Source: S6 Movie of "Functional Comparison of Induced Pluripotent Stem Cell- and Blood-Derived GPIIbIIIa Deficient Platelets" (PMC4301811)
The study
The authors made human induced pluripotent stem cells (hiPSCs) from blood T-lymphocytes of a patient with Glanzmann thrombasthenia (GT), an inherited platelet disorder, and of a healthy control. The patient carries two ITGA2B mutations; this gene encodes one subunit of the integrin αIIbβ3, the main platelet fibrinogen receptor. They compare hiPSC-derived platelets with platelets from blood.

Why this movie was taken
It is one of a set filming control and GT cells on fibrinogen. Here, GT-hiPSC-derived cells from culture supernatant (days 24 to 30 of differentiation) were put in a fibrinogen-coated well with the platelet activators ADP and thromboxane A2. The caption says platelets and a megakaryocyte are shown, but nothing in the frames labels which objects they are; the supernatant is a mixture that also contains other cells and debris. Single panel, differential interference contrast, 40× objective, no fluorescent marker. First image after 1 min, then one per minute, 10 frames. Scale bar 10 µm.

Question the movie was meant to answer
How do the GT-hiPSC-derived platelets and megakaryocyte behave on fibrinogen in the presence of the activators, in shape, attachment and movement?

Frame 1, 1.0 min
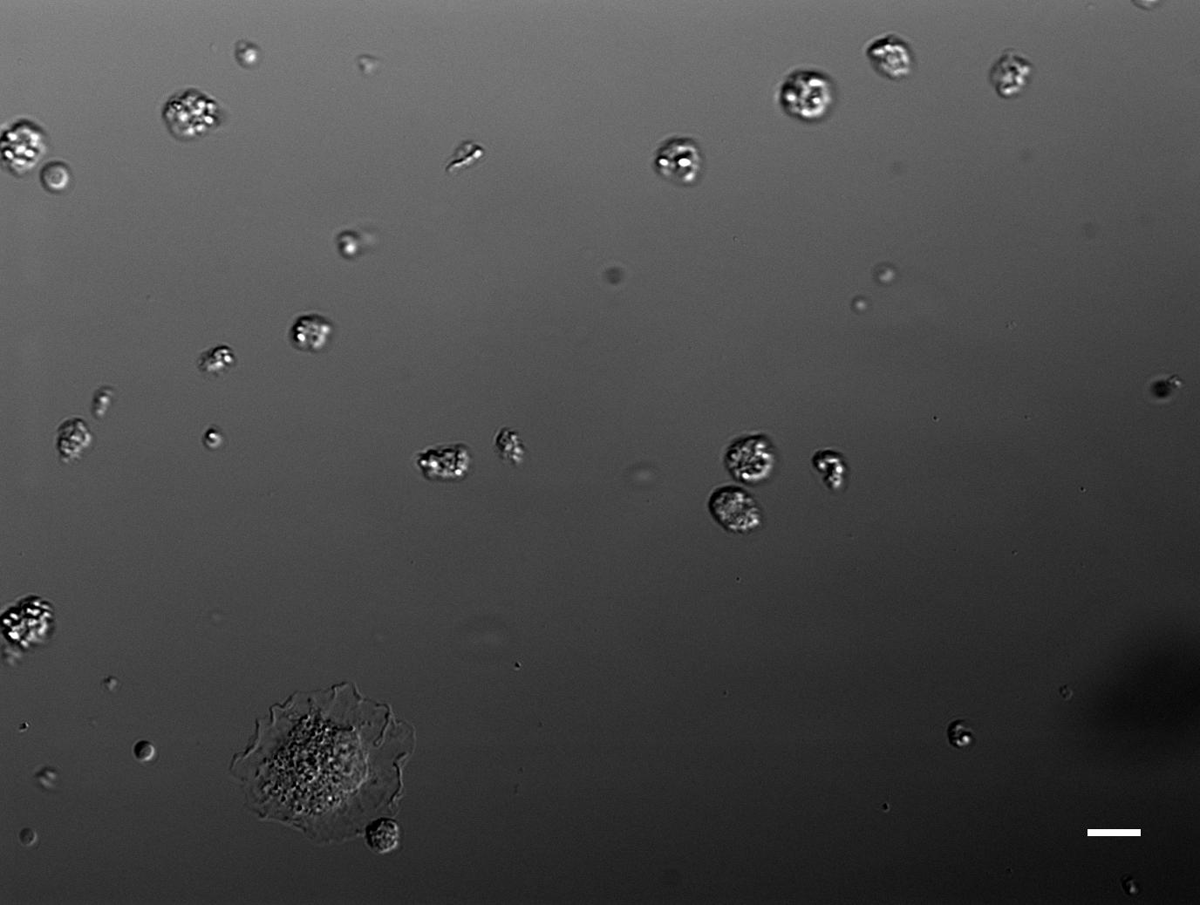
Platelets normally stop bleeding by gripping fibrinogen through the integrin αIIbβ3. ADP and thromboxane A2 act on G-protein-coupled receptors, and the resulting signalling through talin and kindlin switches the integrin to its high-affinity state. Bound integrin then signals back to actin, driving filopodia and a flat lamella. Megakaryocytes, the platelets' parent cells, carry the same receptor and can also spread on fibrinogen. This patient's ITGA2B mutations affect the αIIb subunit, so the experiment asks how much attachment, spreading and movement remains when the activators are present.

At 1 min, one cell is already firmly spread: about 35 µm across, with a granular centre and a thin, scalloped lamella. Its size makes it the probable megakaryocyte, although a macrophage-like or stromal cell from the mixed culture is possible. If it is a megakaryocyte, residual αIIbβ3 or another integrin such as αvβ3, which does not need αIIb, could be holding it.

Almost all the other cells show no lamella. The granular, vesicle-filled ones of about 10 µm look too large for typical platelets. The rounded bodies of 3–5 µm are platelet-sized, but could equally be cell fragments. One thin, elongated particle may have extended a process. A single frame cannot show whether the rounded cells are attached or merely settled.

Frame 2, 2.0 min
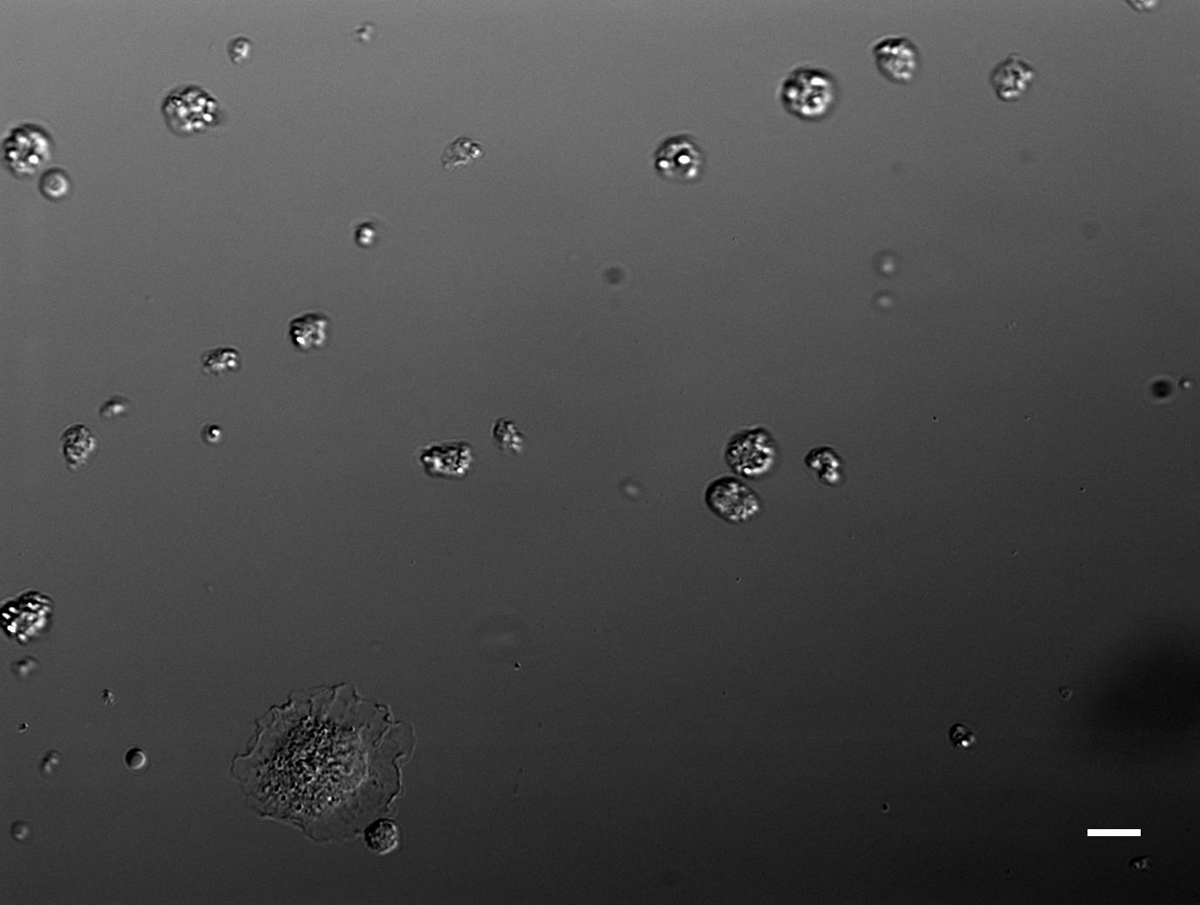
Most of the smaller cells and particles have not gained a firm hold on fibrinogen, despite ADP and thromboxane A2. They shift from under 0.5 to about 4 µm and several turn, each in its own direction, while the spread cell's body and specks on the well floor stay fixed, which rules out stage drift. Unsynchronised steps of this size fit Brownian motion of settled but unanchored bodies, with the smallest moving most, rather than crawling. None has formed a lamella. Weak αIIbβ3 binding could explain this, but so could poor viability or non-platelet identity.

The large spread cell is anchored but its lamella is active: a notch in its upper margin fills outward by about 1 µm and new folds appear behind it, probably local actin-driven protrusion and ruffling. The rounded cell beside it stays in place, and a fold of the margin ends against it, so the two may be attached.

The thin particle now looks broader and less pointed, showing a faint sheet beside its bright ridge. It may be a flattened body that has tipped over, which weakens my suggestion of an extended process, although early spreading remains possible.

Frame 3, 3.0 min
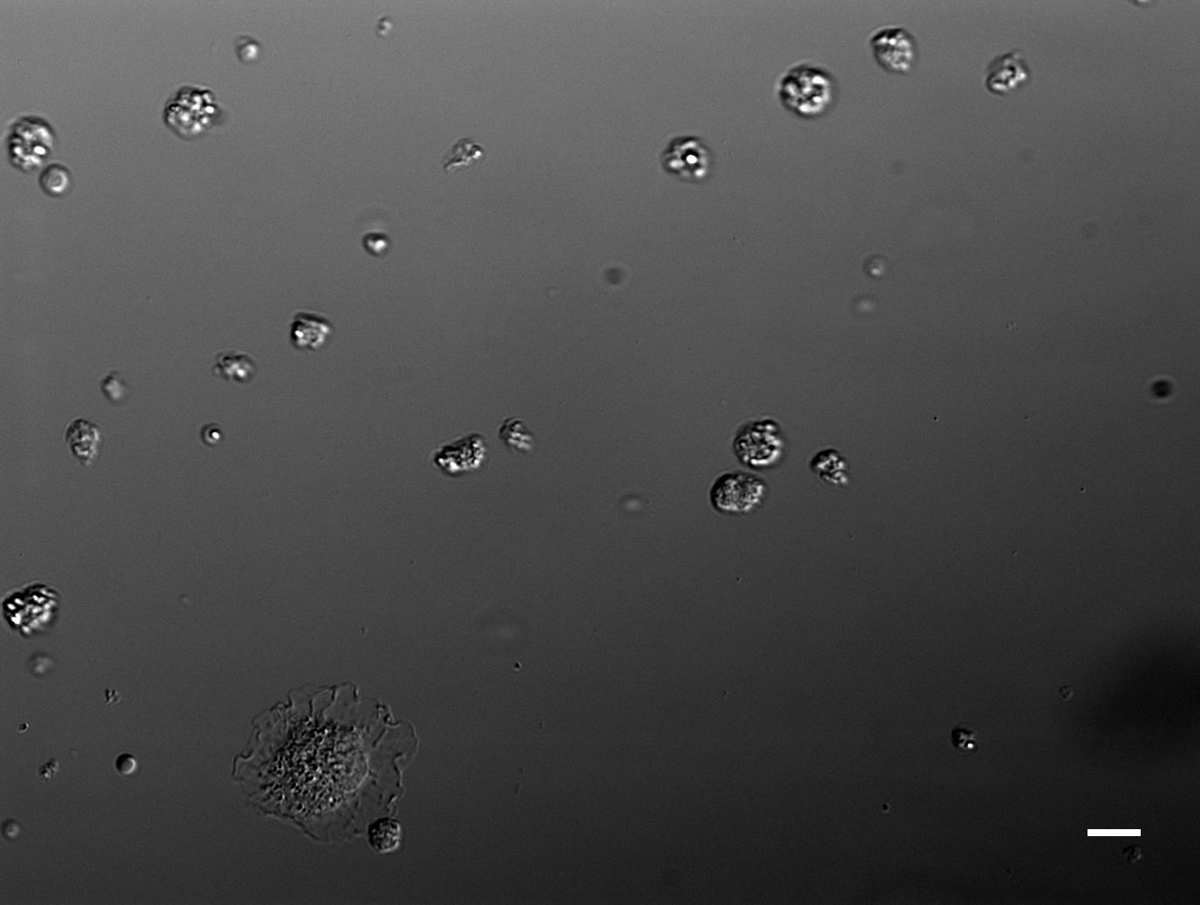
Most of the smaller cells and fragments still lack a firm grip on fibrinogen. They move up to about 4 µm and several turn, yet none spreads. Many neighbours now share a direction, including two large granular cells that move about 2 µm together, so slow fluid flow probably adds to the Brownian motion I emphasised earlier.

Not all are loose. A large granular cell, a smaller one and a tiny round body barely shift while others nearby are displaced. They may be weakly tethered, but without a lamella there is no sign that adhesion has driven actin-based spreading.

The thin particle has also held its place, and its tapered end has returned on the same side. A flattened body rocking on a tether fits this, though a platelet reshaping a short process remains possible.

The large spread cell's body does not move, but its lamella keeps remodelling: the right-hand margin bulges outward by about 0.7 µm and the folds within the sheet change shape. The adhesions under the cell hold while its edge is reworked locally, which is activity without migration. Its rounded neighbour remains alongside.

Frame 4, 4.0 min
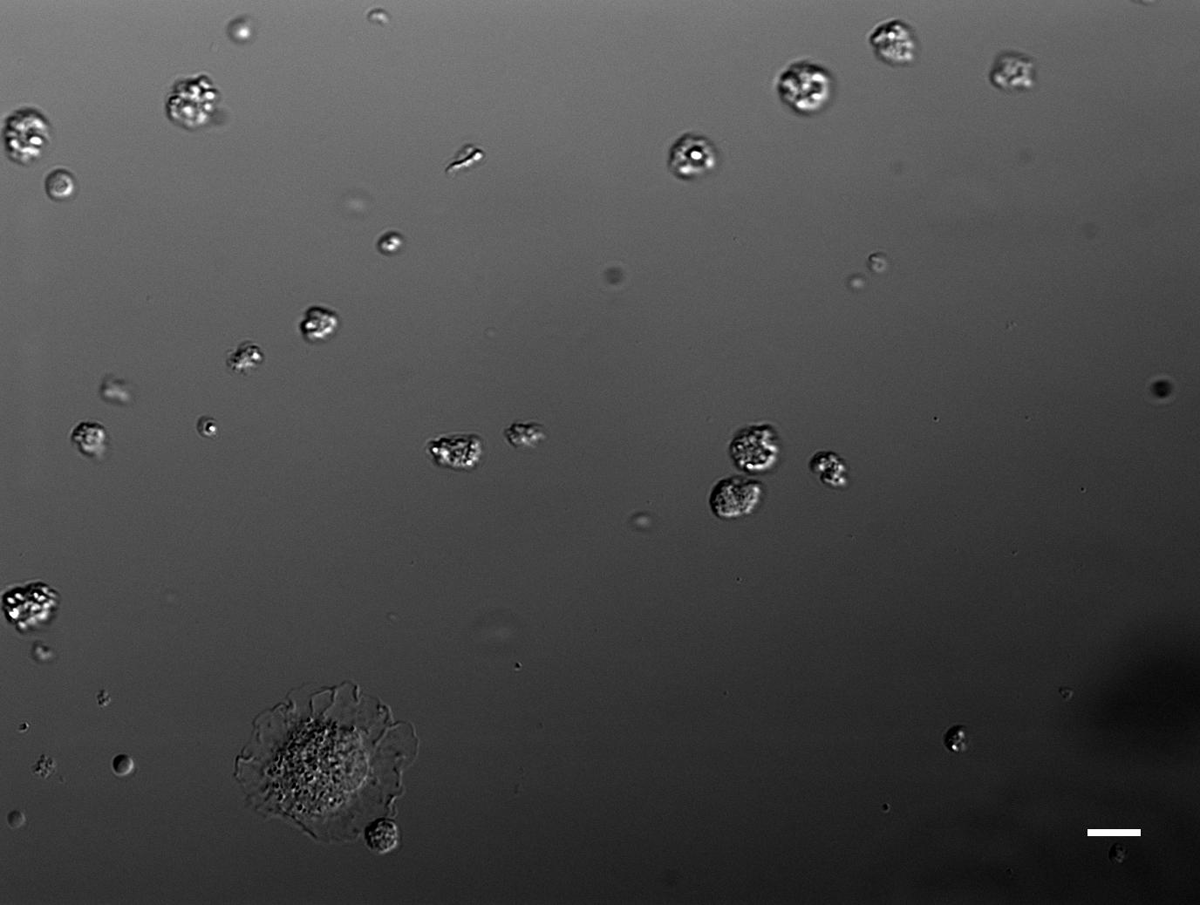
Activation still has not turned contact with fibrinogen into spreading. Most smaller cells and fragments move 1–4 µm, and several turn over without flattening. Some also change height: two small bodies blur while the spread cell stays sharp, so they are probably moving vertically in the fluid rather than anchored to the floor.

At the far left, a large granular cell and the small rounded body almost touching it part by about 3 µm, so no lasting bond joined them. Neighbours in the upper left mostly drift one way, while the paired granular cells shift another, so flow, if present, is local and mixed with Brownian motion.

The thin particle keeps both ends nearly in place while its middle narrows to a sliver, the same profile it showed at 1 min. A flat body turning edge-on explains this better than a growing process, since its length barely changes.

The spread cell is stably adherent, without migration, but its left edge is slowly drawing in, by about 0.6 µm since 1 min, and a thicker fold now lines it. Loss of edge adhesion or local contraction could do this. Its neighbour stays beside it.

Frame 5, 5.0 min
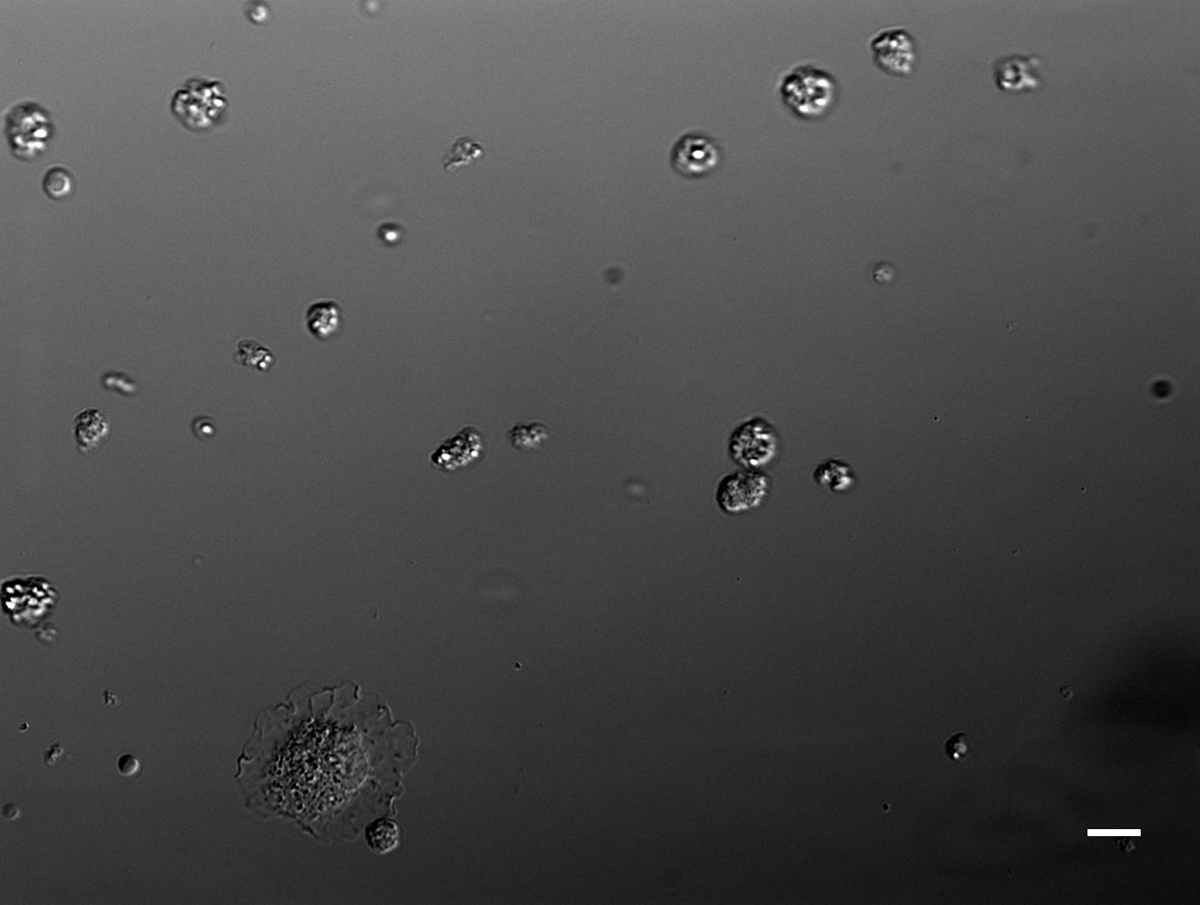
Five minutes with ADP and thromboxane A2 have still not produced a newly spread cell. Most cells and fragments shift about 0.5–4 µm and turn, and an elongated granular cell mid-field rotates almost on the spot, as a loosely resting or weakly tethered body would.

Contacts between cells vary. The paired granular cells stay together while the lower one swings about 1.5 µm around its partner, which suggests weak cohesion, although chance proximity could look similar. Of two small bodies lying close together at right, only one is now distinct; the other has probably left focus or overlapped it, so this is not evidence of aggregation. On the left, a blurred fragment sharpens into a short, lobed rod, consistent with tilting or moving vertically.

The thin particle broadens again with its ends nearly fixed, supporting a tethered, rocking flat body over a growing process.

The large spread cell reworks its edge in opposite directions at once. Its left margin has drawn in by almost 1 µm since 1 min, while a notch on the opposite, upper-right side fills by about 0.6 µm and the long fold beneath it flattens into lamella. This suggests local protrusion and retraction with the body held by stable adhesions. Strong adhesion with an active lamella remains confined to this probable megakaryocyte.

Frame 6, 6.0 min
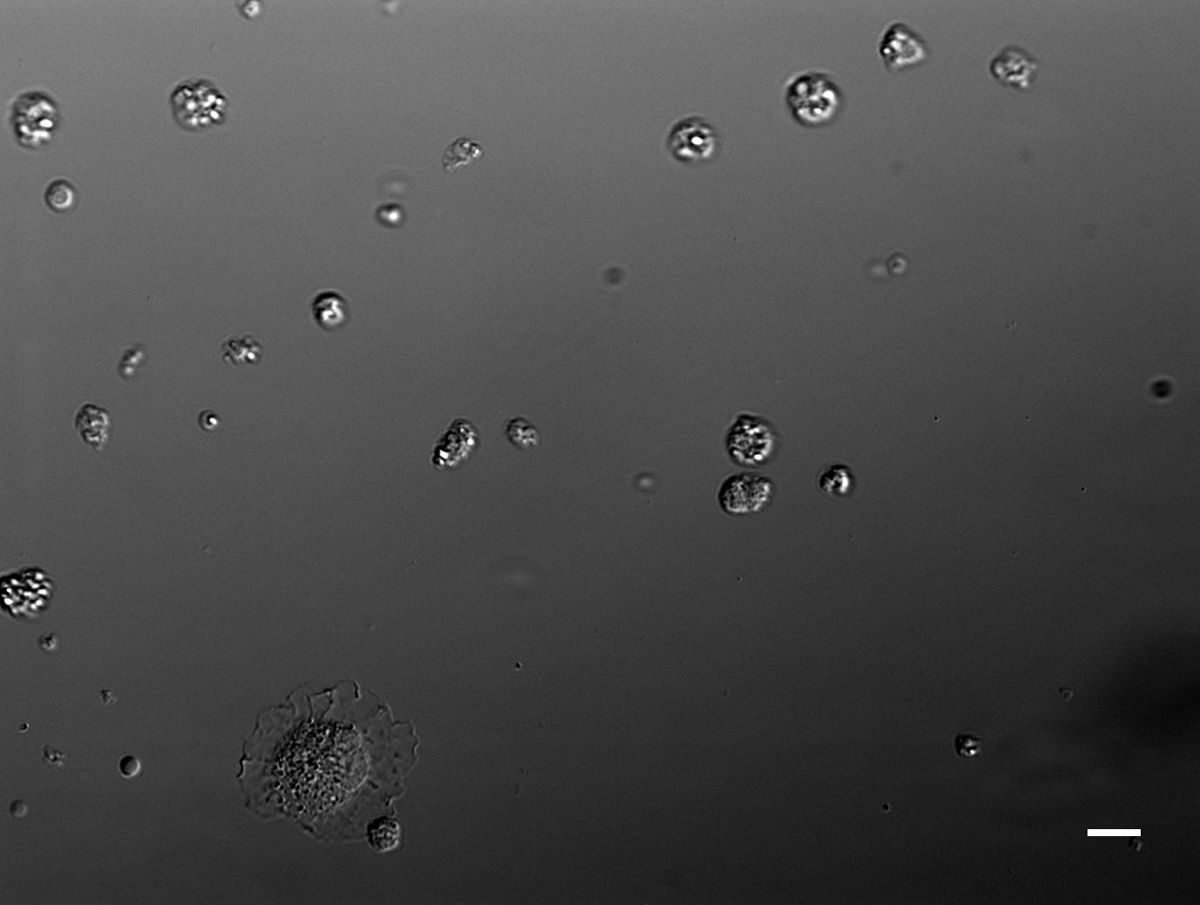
Even apparent partnerships between these cells are proving weak. The paired granular cells, touching a minute ago, now have a gap of roughly 1 µm between them, which weakens my suggestion of cohesion. At far left, a large granular cell and its small rounded neighbour move about 4 µm further apart. At right, a faint second body reappears beside its partner, supporting loss of focus or overlap rather than aggregation.

Most cells and fragments still move about 1–5 µm in mixed directions, the lobed rod furthest while it turns. An upper-right granular cell now looks wedge-shaped, but it moves at the same time, so tumbling is more likely than activation-driven reshaping.

The thin particle stays in place and again shows a faint, leaf-like sheet. It showed nearly the same outline at 2 min and was a sliver at 1 and 4 min, so it is flipping between a face-on and an edge-on view. A flat body hinged to the floor explains this better than a lamella opening in response to the activators.

The large spread cell's left margin continues to draw in while its upper-right notch fills, with its body and rounded neighbour in place and no sign of migration.

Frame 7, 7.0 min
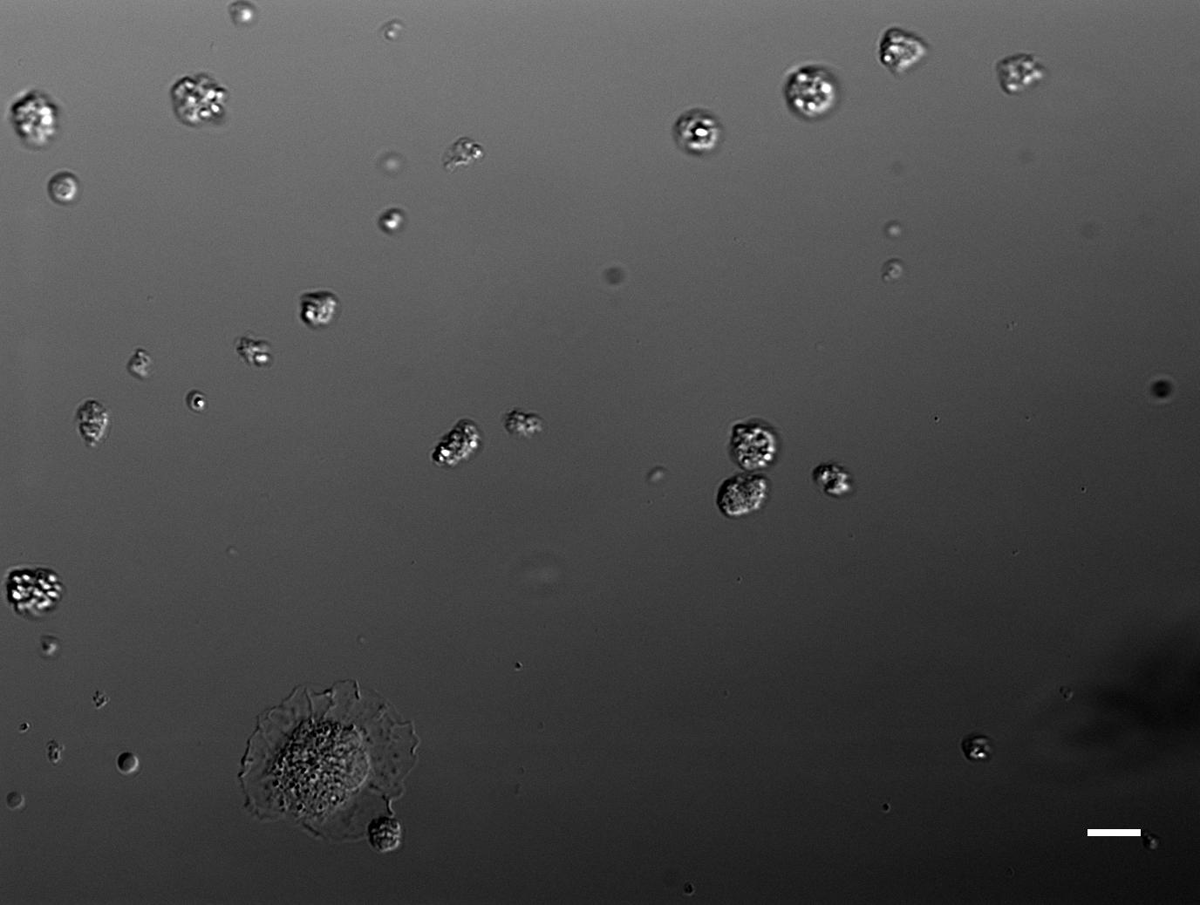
Several of these bodies are irregular, and tumbling keeps presenting new profiles, so activation need not be reshaping them. On the left, a rounded cell turns angular and the lobed rod looks compact, but both shift about 2 µm and neither flattens. A tiny round body nearby moves about 4 µm, so it is still unanchored.

Contacts remain changeable: the gap between the paired granular cells has nearly closed, while the two small bodies at right now lie about 8 µm apart. The latter were not stably aggregated.

The upper-right wedge-shaped cell holds its shape and position, so my tumbling explanation no longer covers its persistence; weak tethering is possible, though it has no lamella. The leaf-like particle shows the same face as at 6 and 2 min without enlarging, which supports a hinged flat body and gives no sign of new spreading.

The spread cell remains anchored while its upper-right margin advances by about 0.7 µm, almost erasing the notch there. Beside its rounded neighbour, the fold that has reached this cell since the start becomes a short, distinct line, perhaps a strand joining them or a stretched edge of the lamella.

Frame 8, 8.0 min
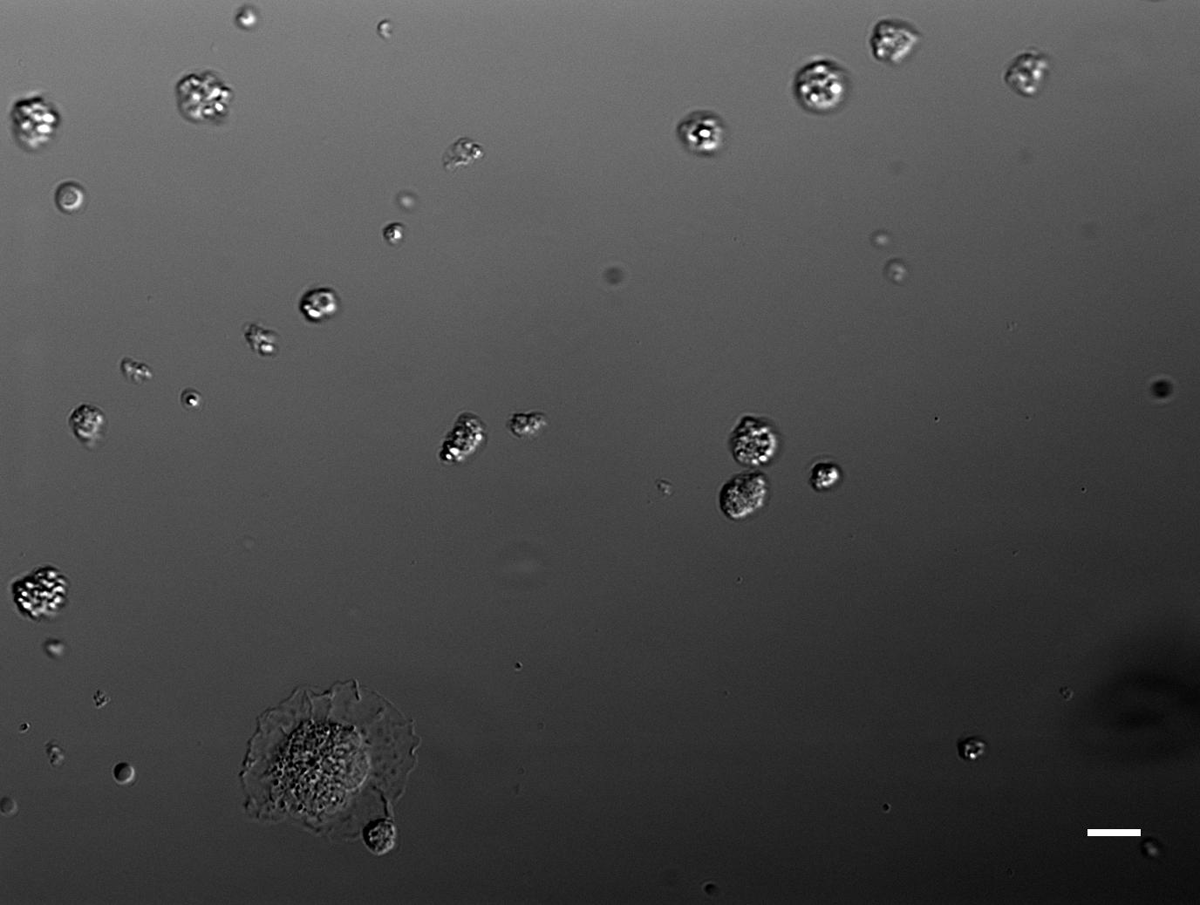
Reversible shape changes at left now argue more strongly for tumbling than for activation. The angular cell looks round again and the compact lobed body is once more a rod, while a neighbouring clumped fragment moves about 2.5 µm. An actin-driven response to ADP and thromboxane A2 would more likely leave these bodies flatter and fixed, and none of them is.

The upper-right wedge-shaped cell keeps its outline but shifts almost 3 µm and turns slightly. Its irregular shape is therefore probably its own, and the weak tether I suggested at 7 min was at best loose.

The leaf-like particle is an exception: it stays in place, so it is probably attached, but its outline still matches its 2 min view, so it is not spreading. A textured body of about 4 µm to the left of the spread cell may be another. It had been shifting 1 µm or more per minute, and now keeps its position and orientation within about 0.3 µm, as if it has caught on the floor, without forming a lamella.

The large spread cell's upper-right margin is now a smooth arc where the notch was, while its left edge draws in by about another 0.5 µm. Its rounded neighbour slides about 1 µm along the margin and the line between them looks longer, which favours a strand or stretched bit of margin tethering the two.

